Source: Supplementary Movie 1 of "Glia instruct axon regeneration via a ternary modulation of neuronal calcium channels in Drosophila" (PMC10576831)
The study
The authors cut single axons of sensory neurons in living Drosophila larvae with a two-photon laser, and test how neuronal calcium channels and the surrounding glia affect whether the axon regrows. They compare two classes of body-wall sensory neuron: class IV (C4da), which detect harsh touch and heat, and class III (C3da), which detect gentle touch.

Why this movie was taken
It is part of the basic description of calcium activity in C4da neurons after axon injury. The neuron carries the membrane-targeted calcium sensor myr::GCaMP6 (brighter when calcium rises). The display is false-coloured; the colour scale is not explained, but blue appears to be dim and green to red brighter. Per the methods, injured larvae were imaged 24 h after injury, without anaesthetic, held in a clay groove under a coverslip, so they can move. Each time point is a thin z-stack (4 µm deep) focused on the cell body. One panel, 80 frames, about 4 s apart, so about 5 min. Scale bar 20 µm. The injury site is not marked.

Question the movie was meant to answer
What does calcium do over time in a C4da neuron whose axon has been cut, and in which parts of the cell?

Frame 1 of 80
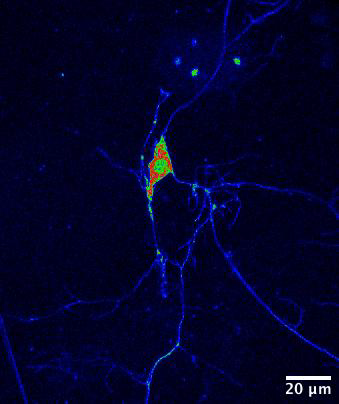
This is a class IV sensory neuron whose axon was cut about a day earlier. Its cell body sends branching dendrites beneath the larval epidermis, and normally a single axon carries signals to the ventral nerve cord. Harsh touch or heat opens channels in the dendrites. The resulting depolarisation drives spikes and admits calcium, partly through voltage-gated channels, before pumps and internal stores clear it. The initial calcium surge expected from the cut itself should be long over, so the movie probes what follows: whether the injured neuron still generates calcium signals, and whether these stay local or involve the whole cell. In other work, class IV axons often regrow whereas class III axons largely fail to, and calcium activity may contribute to that difference.

At this moment the soma and the base of one process give the strongest myr::GCaMP6 signal, while most dendrites are dim, with a few brighter spots at branch points and one brighter distal stretch. The dimmer centre of the soma is probably the nucleus. The soma's brightness cannot yet be read as high calcium, because it also holds more sensor-bearing membrane and lies in focus. A thin, beaded process beside the soma ends in a small swelling and might be the axon stump, but the injury is unmarked. Only changes over time will reveal calcium activity.

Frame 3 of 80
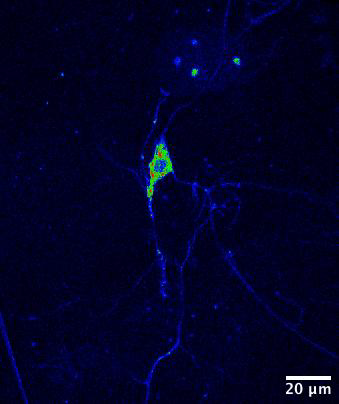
The injured neuron appears to be coming down from a raised calcium state that it shares across soma and dendrites. Over about 8 s, myr::GCaMP6 dims stepwise in the soma, the process leaving its lower end and the dendrites on several sides, with no visible wave travelling from one part to another. The soma keeps its outline while its dim centre, probably the nucleus, becomes clearer. Part of its opening brightness was therefore probably calcium, not just dense membrane.

Such a decline fits calcium pumps and exchangers clearing an earlier influx faster than channels admit more. The trigger precedes the recording: it could be spontaneous activity, handling or movement. The imaging light is possible but less likely, because in other work short-wavelength light excites class IV neurons without the large dendritic calcium rise that noxious heat causes (PMC4786431).

Four bright spots outside the arbor stay nearly constant, arguing against a general loss of illumination. However, some dendrites fade almost completely while others persist, so slight focus drift may contribute, as may bleaching. A renewed rise would strengthen the calcium reading.

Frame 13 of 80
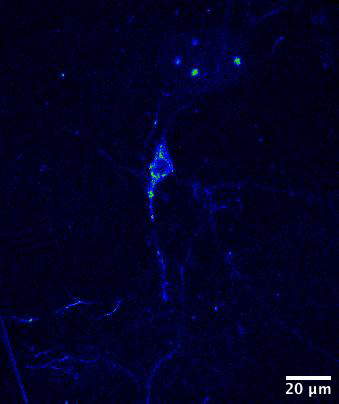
The injured neuron finishes coming down to a low calcium baseline, then begins a new signal that shows first in part of its outer dendrites. Over about 30 s, myr::GCaMP6 falls in the soma, quickly at first and then slowly, until only a granular rim surrounds the probable nucleus and most dendrites are barely visible. Clearance has apparently caught up with influx.

By the current frame, fine branches far from the soma on one side have lit up strongly, while the soma and proximal dendrites recover only slightly. Channels may have opened locally in this distal territory, where thin branches with little volume load with calcium quickly. However, each time point is a stack scanned over about 4 s, and along one of these branches the signal stops abruptly. A rise that began throughout the cell near the end of the scan would also appear first in whichever branches were scanned last. Movement is unlikely, because the soma and outside spots barely shift.

The process below the soma, which ends bluntly, faded less than the dendrites and is another candidate for the axon stump.

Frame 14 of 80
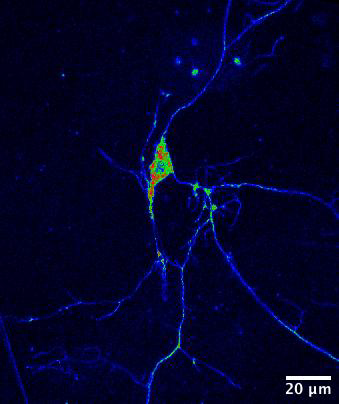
The injured neuron produces a whole-cell calcium transient: within one 4 s interval, myr::GCaMP6 rises steeply in the soma and along nearly every dendrite, revealing branches that had been almost invisible. The outside spots stay constant and the soma holds its place, so brighter illumination or movement is unlikely. Such rapid spread probably reflects depolarisation opening voltage-gated calcium channels throughout the cell, since diffusion alone would be far too slow. In other work, heat-evoked transients across the class IV arbor need L-type calcium channels but not sodium spikes, and probably consist of summed dendritic calcium spikes (PMC4786431). The rise is much faster than the earlier decline, as expected when influx outruns clearance.

The distal branches that lit first now connect visibly with this arbor, so they probably belong to this neuron. Their lead fits a dendritic trigger, but could reflect scanning order if the transient began mid-acquisition.

A dendrite now lights up where it meets the process below the soma, and either joins or merely crosses it. The process itself brightens at and just beyond that point, while only its last stretch, about 8 µm, scarcely responds. It could still be the axon stump.

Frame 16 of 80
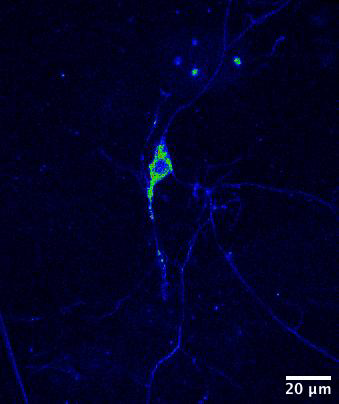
The injured neuron ends its whole-cell transient almost as quickly as it began. Within 4 s, myr::GCaMP6 drops sharply along the dendrites and at their branch points; by 8 s many fine branches are barely visible again, while the soma dims more gradually and keeps a bright rim around the probable nucleus. Influx therefore probably stopped soon after the peak, as expected from a brief burst of calcium spikes, leaving pumps, exchangers and internal stores to clear the load. Thin dendrites should clear faster because they have more membrane per volume, although the soma's dense membrane also keeps it brighter at any calcium level. The outside spots again hold steady.

This fall resembles the opening decline, so the movie probably began on the tail of a similar event, suggesting repeated transients.

The process below the soma stays visible as the dendrites around it fade. Its middle part dims with them, but its blunt end scarcely changes. It remains a plausible axon stump with little calcium response at its tip, though the identity is unproven.

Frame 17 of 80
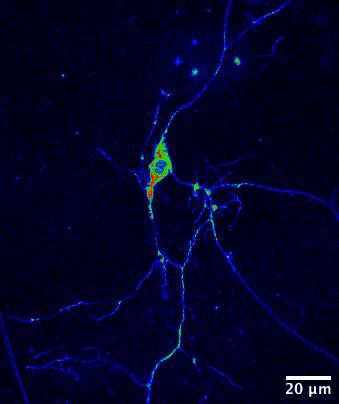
The injured neuron fires again before it has fully recovered, about 12 s after the previous event. Within one 4 s interval, myr::GCaMP6 rises in the soma and along dendrites on every side, re-revealing fine branches that had just faded, while the outside spots hold steady. The previous quiet stretch lasted at least 30 s, so the neuron is not keeping a regular rhythm. It more likely fires irregular bursts, each opening voltage-gated calcium channels across the cell.

Signal is highest at the soma's lower pole and the base of its process, with several branch points also strong. Calcium left over from the last event may add to the new influx there, but dense membrane also makes these sites brighter. The probable nucleus stays dim, which says little about nuclear calcium because the sensor is membrane-bound.

The process below the soma again brightens around the point where dendrites meet it, yet its blunt tip barely responds. That tip may be a weakly responding end of a stump or simply lie out of focus.

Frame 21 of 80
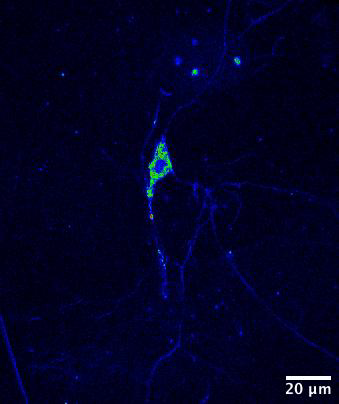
The injured neuron carries its second transient to a slightly higher peak than the first, then clears it throughout the cell. The myr::GCaMP6 signal keeps rising for another 4 s in the soma, branch points and most dendrites, so the earlier frame caught this event partway up. It then falls over about 12 s, staying closer to its peak during the first 4 s than after the first transient. This suggests a longer burst, or calcium entry that tapers off rather than stopping abruptly. Dendrites fade nearly to baseline while the soma keeps a bright rim. The outside spots and a straight neighbouring process do not fade with them, so a general loss of illumination is unlikely.

One small spot on the process just below the soma becomes brighter as its surroundings dim, and stays so while the rest of the process clears. It could be a slowly clearing calcium pocket, but its rise after the peak fits better with a sensor-rich organelle or vesicle that has moved into focus. Farther down, the blunt tip again stays nearly constant while the part above it fades. The tip therefore probably responds weakly, though this does not prove that the process is the axon stump.

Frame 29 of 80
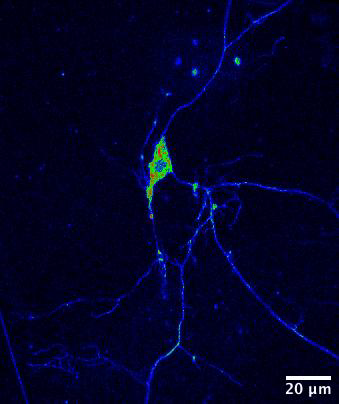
The injured neuron clears calcium to a low baseline, then produces a third whole-cell transient that again appears first in part of its dendritic arbor. After about 20 s of decline, myr::GCaMP6 first rises most strongly in branches far below the soma, while the soma recovers only partly. Within the next 4 s the soma and proximal dendrites brighten steeply, just as the finest of those early branches dim. A distant dendrite on the opposite side, at a similar distance from the soma, lagged behind them.

Local channel opening, perhaps sensory, may have depolarised the early branches before the whole cell was recruited. However, the same branches led in the first event, and branches lying at different depths are scanned at different moments within each 4 s stack. A nearly simultaneous rise caught during one stack could therefore give this same order, so a dendritic trigger remains only possible, and its cause is unseen.

The small spot below the soma stayed bright throughout the quiet phase, favouring sensor-rich membrane over slowly clearing calcium. The blunt tip again barely responds, although the process brightens where dendrites meet it.

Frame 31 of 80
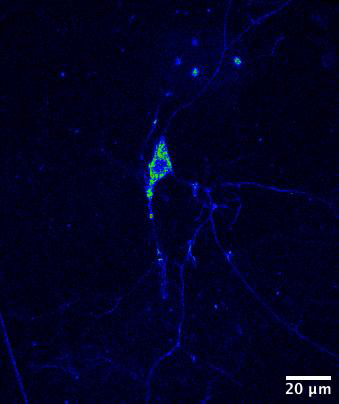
The injured neuron stops admitting calcium soon after its third transient and clears the load throughout the cell. Over 8 s, myr::GCaMP6 falls in two clear steps. Most dendrites lose nearly half of their rise in the first 4 s and roughly two-thirds by 8 s, while the soma dims more slowly to a granular rim around the probable nucleus. The soma recovers along nearly the same course as after the first transient and without the extra 4 s near the peak seen in the second, so this burst of calcium entry was probably brief.

Branch points near the soma now fade with the dendrites, so much of their brightness during the event was probably calcium. By contrast, the small spot just below the soma barely changes, which again favours sensor-rich membrane there.

The process below the soma behaves differently along its length. Its middle part fades with the dendrites, so calcium had risen there too, while its blunt end holds steady. That end may admit or retain calcium differently, or lie at another depth. The outside spots hold steady, so the cell-wide fall is mainly calcium.

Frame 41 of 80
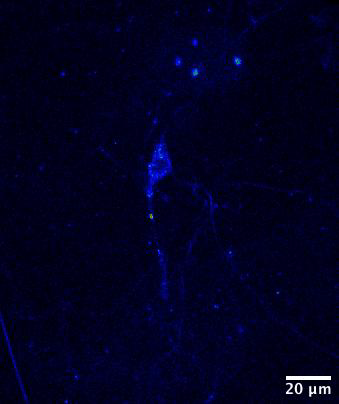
The injured neuron enters its longest quiet stretch so far, with no renewed whole-cell transient seen over about 40 s. Most distal dendrites lose nearly all their remaining myr::GCaMP6 signal within the first 8 s, proximal branches linger faintly, and the soma keeps dimming slightly to the end. Most of the soma's fall is over within about 16 s and resembles earlier recoveries. The slow tail that follows could reflect slow extrusion, calcium trickling back from stores, or sparse residual activity. Gradual bleaching explains it at least as well, because the blunt tip, the neighbouring straight process and some outside spots have faded by a comparable amount since the earlier quiet periods.

The soma's bright granular rim now sinks to a weak, more even signal, so much of that rim after earlier events was probably residual calcium rather than membrane alone. The small spot below the soma remains bright, which again favours a sensor-rich deposit. The blunt end of the lower process changes little and now outshines most dendrites. A high resting signal with weak calcium response remains plausible, though its identity as the axon stump is unproven.

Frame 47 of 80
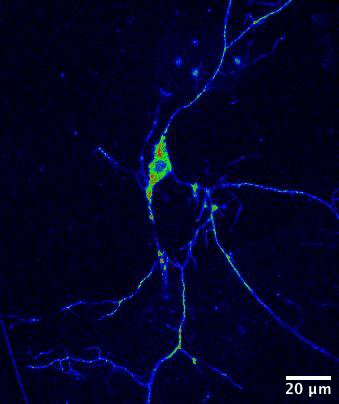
The injured neuron breaks its long quiet stretch with a fourth whole-cell calcium transient. For another 20 s, myr::GCaMP6 shows only flicker around the baseline. Then, within one 4 s interval, the soma and dendrites on every side brighten together. This time no branch visibly leads, so the event could have begun anywhere, or any dendritic lead was too brief to catch. About 72 s separate this event from the third, against roughly 12 and 48 s for the earlier gaps, confirming irregular firing. Because calcium had settled so low, the strong signal at the soma's poles must be mostly new influx, not leftover load.

The small spot below the soma scarcely brightens beyond its usual flicker while the membrane around it does. That weakens my sensor-rich-membrane reading: sensor sealed away from the cytosol, perhaps in a lysosome or other vesicle, fits better. The lower process brightens strongly where dendrites meet it, yet its blunt tip again stays dim.

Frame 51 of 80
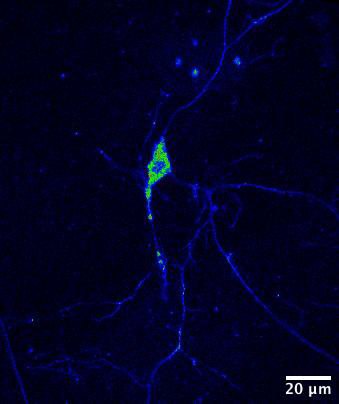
The injured neuron fires a fifth transient about 8 s after the fourth, the shortest gap so far, then clears calcium again. Within 4 s of the fourth event, myr::GCaMP6 falls by roughly a third to a half of its rise in the dendrites and much less in the soma; 4 s later the soma and dendrites brighten together, then fade over the next 8 s. The outside spots stay steady, so this is probably a pair of bursts of calcium entry separated by a brief pause. In other work, class IV neurons produce burst-and-pause firing with large dendritic calcium rises during noxious heat, using L-type calcium channels (PMC4786431), but no stimulus is known here.

The soma climbs higher than at the fourth peak, and so do several dendrites, while others merely return to their earlier level. Calcium left from the first burst probably adds to the second influx, especially in the soma, where clearance is slower. A stronger second burst would also explain the rise, so summation is not proved and is not confined to the soma.

The spot below the soma stays bright through the pause but dims by the end, making a completely sealed deposit less certain. The blunt tip of the lower process again barely follows either burst.

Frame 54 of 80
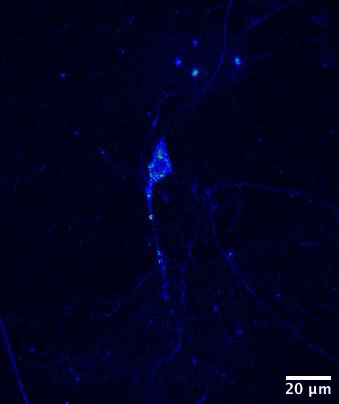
The injured neuron ends its paired burst without firing a third time and spends these 12 s clearing the combined calcium load. Myr::GCaMP6 falls steadily in the soma, from a bright ring around the probable nucleus to scattered grains, while the dendrites, already low, fade almost to baseline. The soma lags as before, probably because its larger volume per membrane area slows extrusion, and the load from two bursts may prolong this. Its brightest patches fade too, so they mainly reported calcium near sensor-rich membrane.

The small spot below the soma stays bright throughout, so its dimming in my last note was probably flicker; a calcium-insensitive deposit again fits better. The lower process's blunt tip also holds nearly steady. The thin process beside the upper soma, my first stump candidate, keeps only its prominent bead as the adjacent dendrite fades, while the swelling at its far end dims with the dendrites. Most of this process therefore still follows the cell's calcium, and the bead may be another sensor-rich deposit.

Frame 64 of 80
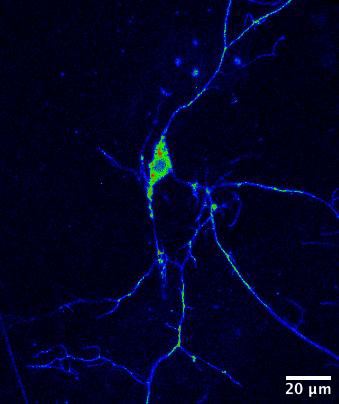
The injured neuron rests for about a minute after its paired burst, then fires a sixth whole-cell transient. For roughly 20 s, myr::GCaMP6 sinks to a low level in the soma and dendrites. A faint recovery follows in some distal branches, but it barely exceeds flicker, so it is only a weak hint of a dendritic trigger. Within a single 4 s interval the soma and the whole visible arbor then brighten strongly, too quickly for calcium to diffuse between them; depolarisation probably opened voltage-gated channels throughout. The neuron can therefore still recruit its entire arbor after five earlier events, with dendritic peaks as high as before and no obvious exhaustion.

The straight neighbouring process and the outside spots hold steady meanwhile, which argues against brighter illumination. The lower process lights up where dendrites meet it, yet its blunt tip again does not. The thin process beside the upper soma brightens along the soma and at its far swelling, though not at its prominent bead, as expected if most of it shares the cell's calcium signal and the bead is a deposit.

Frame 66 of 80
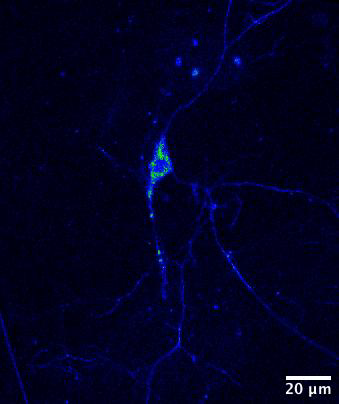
The injured neuron ends its sixth transient without a second burst and clears calcium throughout the cell. Within 4 s, myr::GCaMP6 falls steeply in dendrites and at branch points on every side; by 8 s most fine branches are almost lost, while the soma retains patches around the probable nucleus. Influx therefore probably stopped soon after the peak, as after the first and third events. The long branch leading away below the soma keeps more signal than its neighbours, perhaps through slower local clearance or better focus.

The spot below the soma remains visible but loses roughly a third of the brightness it had before this event, a larger change than its usual flicker. A vesicle drifting out of focus or losing sensor would fit better than a calcium response, because it falls below its level at rest. Grains persist in the lower process where dendrites seemed to join or cross it. The blunt tip and the straight neighbouring process change little, so there is no sign of tissue movement, and the tip's weak response stands. The process beside the upper soma fades except at its bead, supporting a real calcium rise along most of it.

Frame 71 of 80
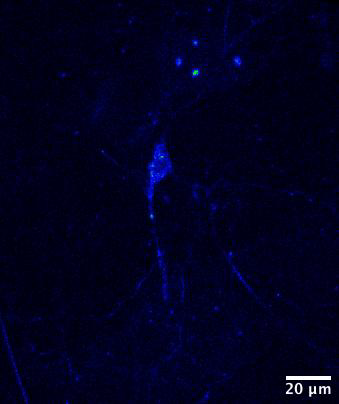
The injured neuron finishes clearing its sixth transient and returns to a low calcium baseline, with no new burst over these 20 s. Myr::GCaMP6 falls in the soma mainly during the first 8 s, then levels off with only flicker. The dendrites lose most of their remaining signal over about 12 s. The plateau suggests that extrusion again balances a small resting influx, and six events have left no obvious lasting calcium load. One outside spot brightens as the neuron dims, which argues against failing illumination but hints at a slight focus shift.

The long branch below the soma keeps a visible segment while its ends fade, more likely a stretch lying in focus than a local calcium domain. Grains in the lower process, which I read as partly calcium-independent, now fade considerably, so they mostly reported lingering calcium. The spot just below the soma persists, as does the blunt process, still consistent with a high resting signal or a non-responding deposit.

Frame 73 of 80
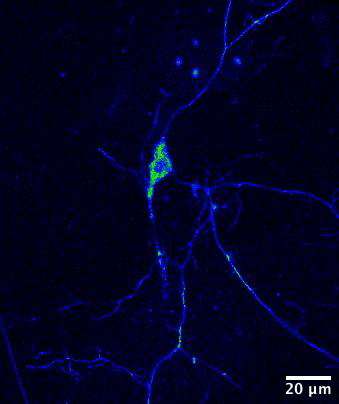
The injured neuron fires a seventh whole-cell transient about 36 s after the sixth, again at an irregular interval. The soma stays at baseline for the first 4 s, while a few lower dendrites become slightly clearer, barely beyond flicker. In the next 4 s, myr::GCaMP6 jumps in the soma and in dendrites on every side, again too fast for calcium to diffuse between them. Seven events within five minutes suggest that the cut neuron keeps its excitability and calcium-channel machinery across the arbor. This peak is lower than the sixth in both soma and dendrites, so the events vary in strength as well as timing, although sampling every 4 s can miss a true peak.

One outside spot dips slightly as the arbor lights up, but the straight neighbouring process and the blunt tip hold steady and no part of the tissue visibly shifts. Movement therefore cannot account for the cell-wide rise, and no muscle twitch is evident. The lower process brightens along most of its length, while its blunt tip again does not follow, so weak calcium entry there remains possible.

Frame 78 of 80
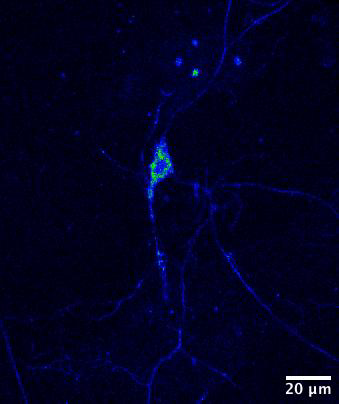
The injured neuron fires an eighth whole-cell transient about 12 s after the seventh, making its third closely spaced pair. Myr::GCaMP6 falls through soma and dendrites for 8 s, then jumps everywhere within 4 s. This event outshines the seventh in both soma and dendrites. The soma and several dendrites still held nearly half of the seventh event's rise, so leftover calcium could account for much of the soma's higher peak. In the dendrites the gain is larger than the leftover, so a longer or denser burst of calcium entry probably contributed, although sampling every 4 s may have missed the seventh peak. The dendrites then lose most of their signal over 8 s, while the soma again lags, keeping a grainy rim around the probable nucleus.

The outside spots, the straight neighbouring process and the blunt tip do not change consistently with this peak, and the soma barely shifts. No muscle twitch is therefore apparent, and the rise is mainly calcium. If the axon is still disconnected, this neuron could not readily command a movement itself in any case. What triggers its paired events remains unseen.

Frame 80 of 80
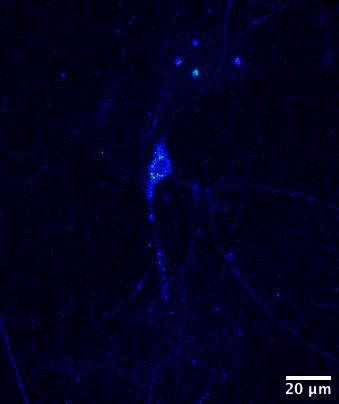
The injured neuron ends the recording by clearing its eighth transient, with no further burst. Over 8 s, myr::GCaMP6 falls in the soma from a grainy rim around the probable nucleus to a few scattered grains, while the dendrites on every side sink from faint to almost invisible. Extrusion and uptake into stores therefore still outpace entry, with the soma again lagging. The outside spots hold steady, so the fall is mainly calcium. The blunt end of the lower process persists without a clear response, whereas the spot below the soma is now only a faint remnant of its earlier brightness.

Taken together, about a day after axotomy this neuron produces at least eight brief, irregular transients in five minutes, each involving soma and dendrites, from a baseline it can restore. Repeated opening of voltage-gated channels, probably as calcium spikes, is the likeliest cause, although voltage was not recorded. Without an uninjured neuron, a marked axon or a known stimulus, this movie alone cannot show that injury causes the activity or that it drives regrowth.

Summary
A class IV neuron's dendrites detect harmful stimuli; depolarisation opens voltage-gated calcium channels, and pumps, exchangers and stores then clear the calcium. Myr::GCaMP6 reports this near membranes. About a day after axotomy, this neuron opened on a high signal that fell within seconds, probably the tail of an earlier event. It then produced eight transients, at about 52, 64, 112, 184, 192, 252, 288 and 300 s. Soma and dendrites rose within one or two 4 s intervals, too quickly for calcium to diffuse between them, so depolarisation probably coordinated the entry. In other work, heat-evoked class IV dendritic transients need L-type channels but not sodium spikes (PMC4786431), so calcium spikes are likelier here than back-propagating action potentials. Dendrites usually cleared in 8–16 s, while the soma lagged. The gaps ranged from 8 to 72 s. The arbor sank to a low baseline by about 160 s, yet fired again, and was clearing its last event at 316 s. Outside spots, a neighbouring process and the soma's position showed no consistent change with the events, arguing against illumination or movement. Several steady structures faded slowly, so small declines in baseline may be bleaching.

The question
Partly answered. Calcium in this injured neuron rises repeatedly and irregularly, in brief transients shared by the soma and visible dendrites, and returns to a low baseline between them. Frames 13–14 show the clearest rise, 17 a quick repeat, 41 the quiet state, 47–51 a pair, and 64–66 a rise and its clearance. Axonal calcium remains unresolved, because neither candidate stump is confirmed. The stronger candidate is the roughly 50 µm process leaving the soma's lower pole: most of it follows the transients, but its last 8 µm or so does not. The probable nucleus cannot be judged with a membrane-bound sensor. The paper's companion recording of a class III neuron shows no comparable whole-cell event in its soma. Without an uninjured class IV neuron, however, this movie cannot show that injury causes these events, nor that they affect regrowth.

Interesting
First, three pairs came 8–12 s apart, and in each pair the second event began before the first had cleared. The second peak was usually higher in the soma and in several dendrites. Slow clearance may let the cell sum closely spaced bursts, perhaps influencing transcription, but a stronger second burst would look the same. Pairing is clear and summation only possible; faster imaging with electrical recording and a nuclear sensor could test both.

Second, the same distal branches brightened before the soma in the first and third events. Dendrites may trigger some bursts, but branches at different depths are scanned at different times within each 4 s stack, which could create the same order. Confidence is low. Fast volumetric imaging with a calcium-insensitive membrane marker, immobilisation and varied light intensity would help.

Third, the lower process's blunt end stays visible when most dendrites fade, yet does not follow transients that reach the process just above it. It could be a stump end with high resting calcium, accumulated sensor or a stretch lying at another depth. Confidence is low; marking the cut site and using a ratiometric sensor with an axonal marker would distinguish these.

